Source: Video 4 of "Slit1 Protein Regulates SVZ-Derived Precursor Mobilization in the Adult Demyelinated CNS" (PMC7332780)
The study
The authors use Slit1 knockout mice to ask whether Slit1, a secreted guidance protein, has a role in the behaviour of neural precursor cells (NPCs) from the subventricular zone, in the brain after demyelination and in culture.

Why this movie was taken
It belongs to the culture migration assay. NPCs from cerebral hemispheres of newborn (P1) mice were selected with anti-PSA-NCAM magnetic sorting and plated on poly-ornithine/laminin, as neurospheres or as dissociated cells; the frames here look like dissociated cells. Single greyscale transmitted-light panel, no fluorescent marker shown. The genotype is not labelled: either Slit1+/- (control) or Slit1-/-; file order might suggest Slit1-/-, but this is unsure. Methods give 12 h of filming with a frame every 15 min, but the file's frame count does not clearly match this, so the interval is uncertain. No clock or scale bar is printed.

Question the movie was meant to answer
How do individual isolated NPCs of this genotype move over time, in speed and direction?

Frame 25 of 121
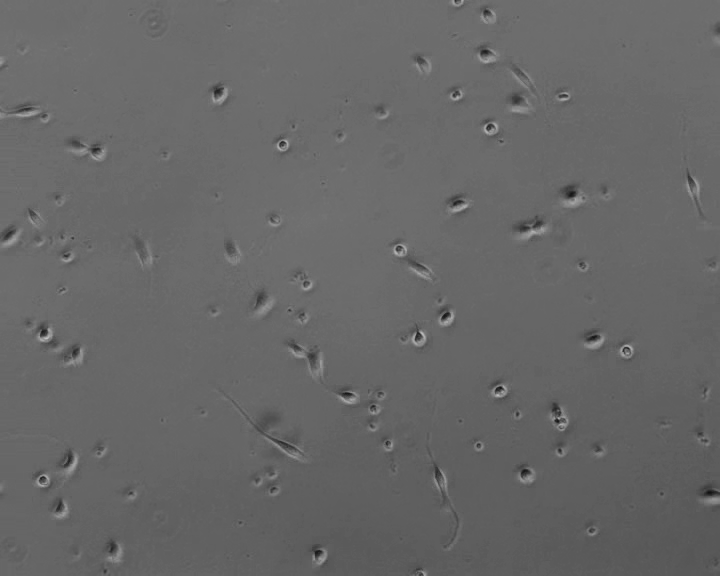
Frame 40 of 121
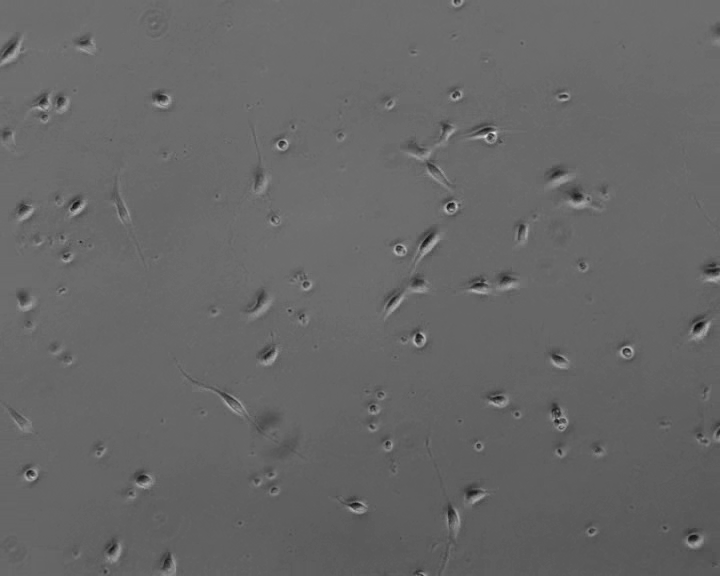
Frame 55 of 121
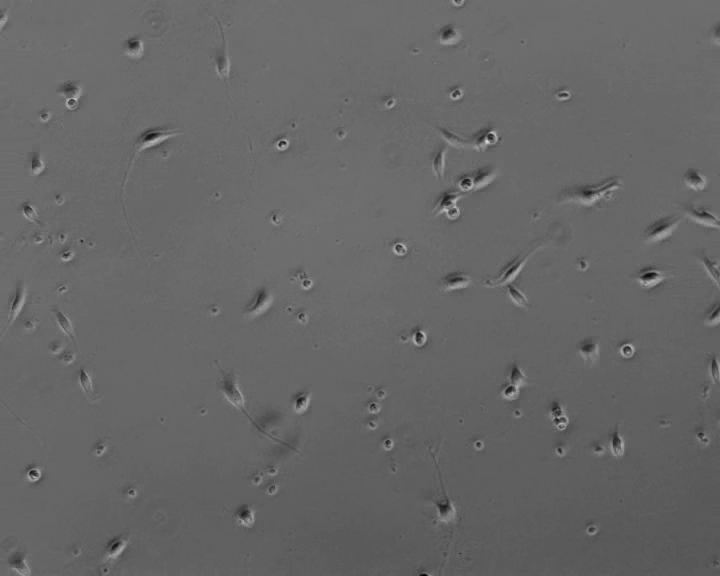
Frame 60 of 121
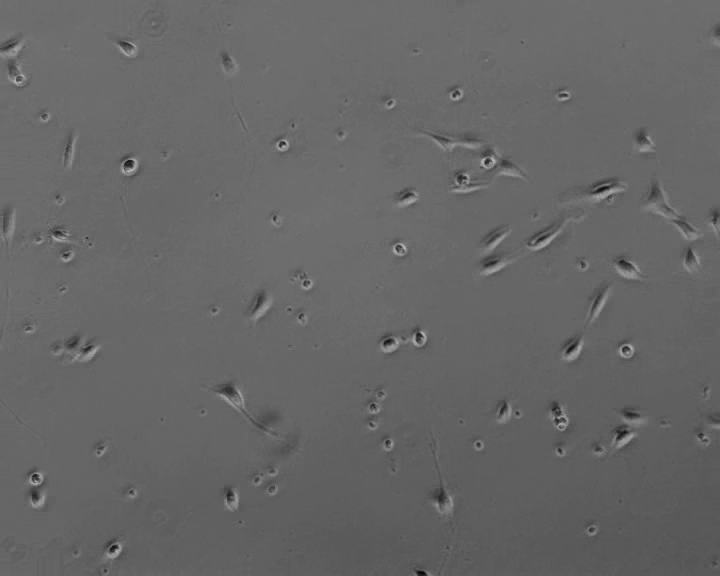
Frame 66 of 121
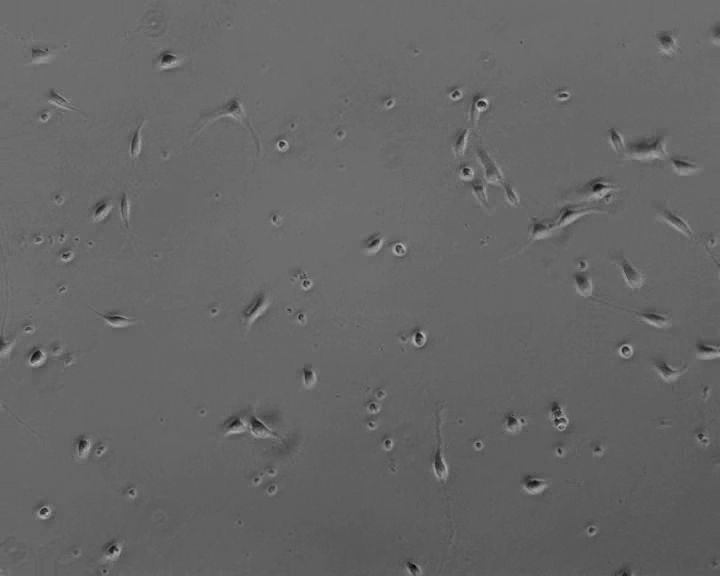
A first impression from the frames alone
Division axes that start off the mother's long axis return to it as the daughters respread. Seen: in the upper-left division the doublet is tilted from the mother's process, yet the daughters align along that path. In the lower-left division the doublet at frame 83 lies across the mother's long axis, yet the respread body and separating daughters run roughly along it. The first division may be a further case: the mother is elongated roughly sideways at frame 14, the bright dividing body is taller than wide at 21, and the flattened pair lies sideways again at 25. The lower-centre division starts already aligned, so correction is seen only when there is an error. Established: retraction fibres can orient the spindle and guide daughter respreading in other cells. Inference: retained adhesions may store a migration axis through mitosis and correct it after cleavage in migrating neural precursors.

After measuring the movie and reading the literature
Daughter cells do not reliably correct division angle
Among ten measurable divisions of cultured brain precursor cells, a few badly tilted daughter pairs swung back towards the line their mother lay along, but about as many pairs swung away; a precise correction is ruled out, while a loose memory of the mother's direction, already known in other cells, is not.

The decisive tests are missing: no adhesion or membrane marker, no cutting of retraction fibres, no known genotype, and only four clearly misaligned pairs. What can be tested is whether daughters end nearer the mother's axis than the fresh pair was. Over ten divisions, a precise correction is excluded and a loose one is undecided.

Migrating neural precursors here retract to a bright sphere, cleave, flatten and crawl apart. The file holds 73 distinct images, so each cleavage is seen in one or two. In the lower-left division the pair lies 84 degrees across the mother, respreads within 4 degrees of her axis, then separates 37 degrees off as another cell pushes in. In the upper-left division the pair matches the mother's soma (14 degrees); what the daughters follow is her trailing process, whose remnant stays visible. In the first case the mother turns so much before rounding (37, 152, 98 degrees) that the verdict depends on the frame, and the doublet is at frame 20, not 21. The lower-centre division is aligned throughout.

Three more divisions in this movie and three in Video 3 were added. At separation 4 of 10 pairs move towards the mother's last axis and 5 of 10 away; one aligned pair respreads 82 degrees off. A real return with 10-20 degree scatter would give a mean gain of 19-27 degrees and would have been detected; the observed values are -6.7 to +5.3. Of four badly tilted pairs three move closer, about what random axes give (83%).

Evidence against my reading must stand beside this. With an earlier mother axis, or the process, as reference, 6 of 10 move closer and 3 away, all four tilted pairs improve, and the gain is near the 97th percentile of chance. Mother and respread axes are weakly related (permutation p about 0.03, unblinded, several comparisons). A return with 30-40 degree scatter is therefore possible. In 6 of 10 divisions the pair becomes one compact outline before flattening, so re-compaction or stacking may make the doublet angle unreliable; this is inferred.

Loose memory of this kind is established: retraction fibres guide daughters into the mother's footprint, less so in motile cells (PMC7614879). Correction after anaphase is known in epidermis through other cues (PMC6959978). The source paper's passages and Figure 6 treat only speed and turning.

Verdict: realignment occurs in some divisions; reliable correction does not in these ten; the adhesive cause is untested.

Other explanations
1. Loose retraction-fibre/process memory. For: D2 remnant with a daughter on it; remnants in D3 and D4; weak mother-respread relation (p about 0.03). Against: D11; D6 stays 45-75 off at separation; no marker. About 55% as a contributor; known from other cells.
2. Active correction specific to misaligned pairs. For: D4, D7 in part; 3 of 4, or 4 of 4, misaligned pairs end closer. Against: random axes give 83%; tight return excluded; D11 and D2 (soma) go away. About 10%.
3. Projection or re-compaction: 6 of 10 doublets become one compact outline. Against: D2, D3, D5 look coplanar. About 60% as a contributor; untested without z.
4. Unstable mother reference: D1 (37, 152, 98) and D2 (17 versus 60) change verdict with the reference; D6 partly. Shown for these; it also weakens my own negative.
5. Neighbour contact: D4, D7, D9, D11. Excluding these four, the 6 others give 2 closer and 4 away (last axis) or 4 and 2 (alternative), so contact does not decide it. About 35% as a contributor.
6. Daughters simply keep the doublet axis, with wide scatter: predicted correlation 0.72-0.74, close to observed, but a mean gain of about -6.5 fits only the last-axis separation value. About 15%.

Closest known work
Nearest, PMC7614879 (opened): retraction fibres are a physical memory of interphase shape, orient the spindle and guide daughters back into the mother's footprint; lost with oncogenic Ras and reported weaker in more motile cells. Same: memory of mother shape, guided respreading. Differs: MCF10A epithelial cells. Left as new here: only one clear sighting (D2) of a daughter using a retained process in a migrating neural precursor.
PMC6959978 (opened): telophase correction within an hour in mouse epidermis. Same: axis changes after anaphase. Differs: stratified tissue; basal contact, LGN and junction proteins, not a mother's process.
PMC7619237 (opened): interphase morphology sets division mode; includes neural progenitors on micropatterns. Differs: retained elongation and daughter asymmetry, not axis return after rounding.
PMC7521479 and PMC4910015 (abstracts only): adhesion geometry and retraction fibres set the spindle axis.

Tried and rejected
My first draft said the mean gain of about zero matched random axes. Rejected: random axes predict about -10 degrees, so the data sit above chance for the alternative axis and nearly so for respreading; I lowered my probability and changed the verdict to 'cannot tell'. The error-gain correlation alone is a weak test (a true return gives 0.86-0.99, random 0.82-0.83); with 12-degree angle noise it spans about 0.48-0.87. Eight divisions with true separation only: last axis gain -5.4 (3 closer, 4 away), alternative +10.9 (5 closer, 2 away).
The bright-ring detector found the four cited divisions plus three more in Video 4; in Video 3 the threshold was lowered and candidates screened by eye, so divisions may be missed. Merged masks were replaced by landmarks. A cell against a bright dead cell at f15-19 was excluded. D10 was dropped: no clear doublet. Genotypes were not compared: unlabelled, only 3 divisions in Video 3.

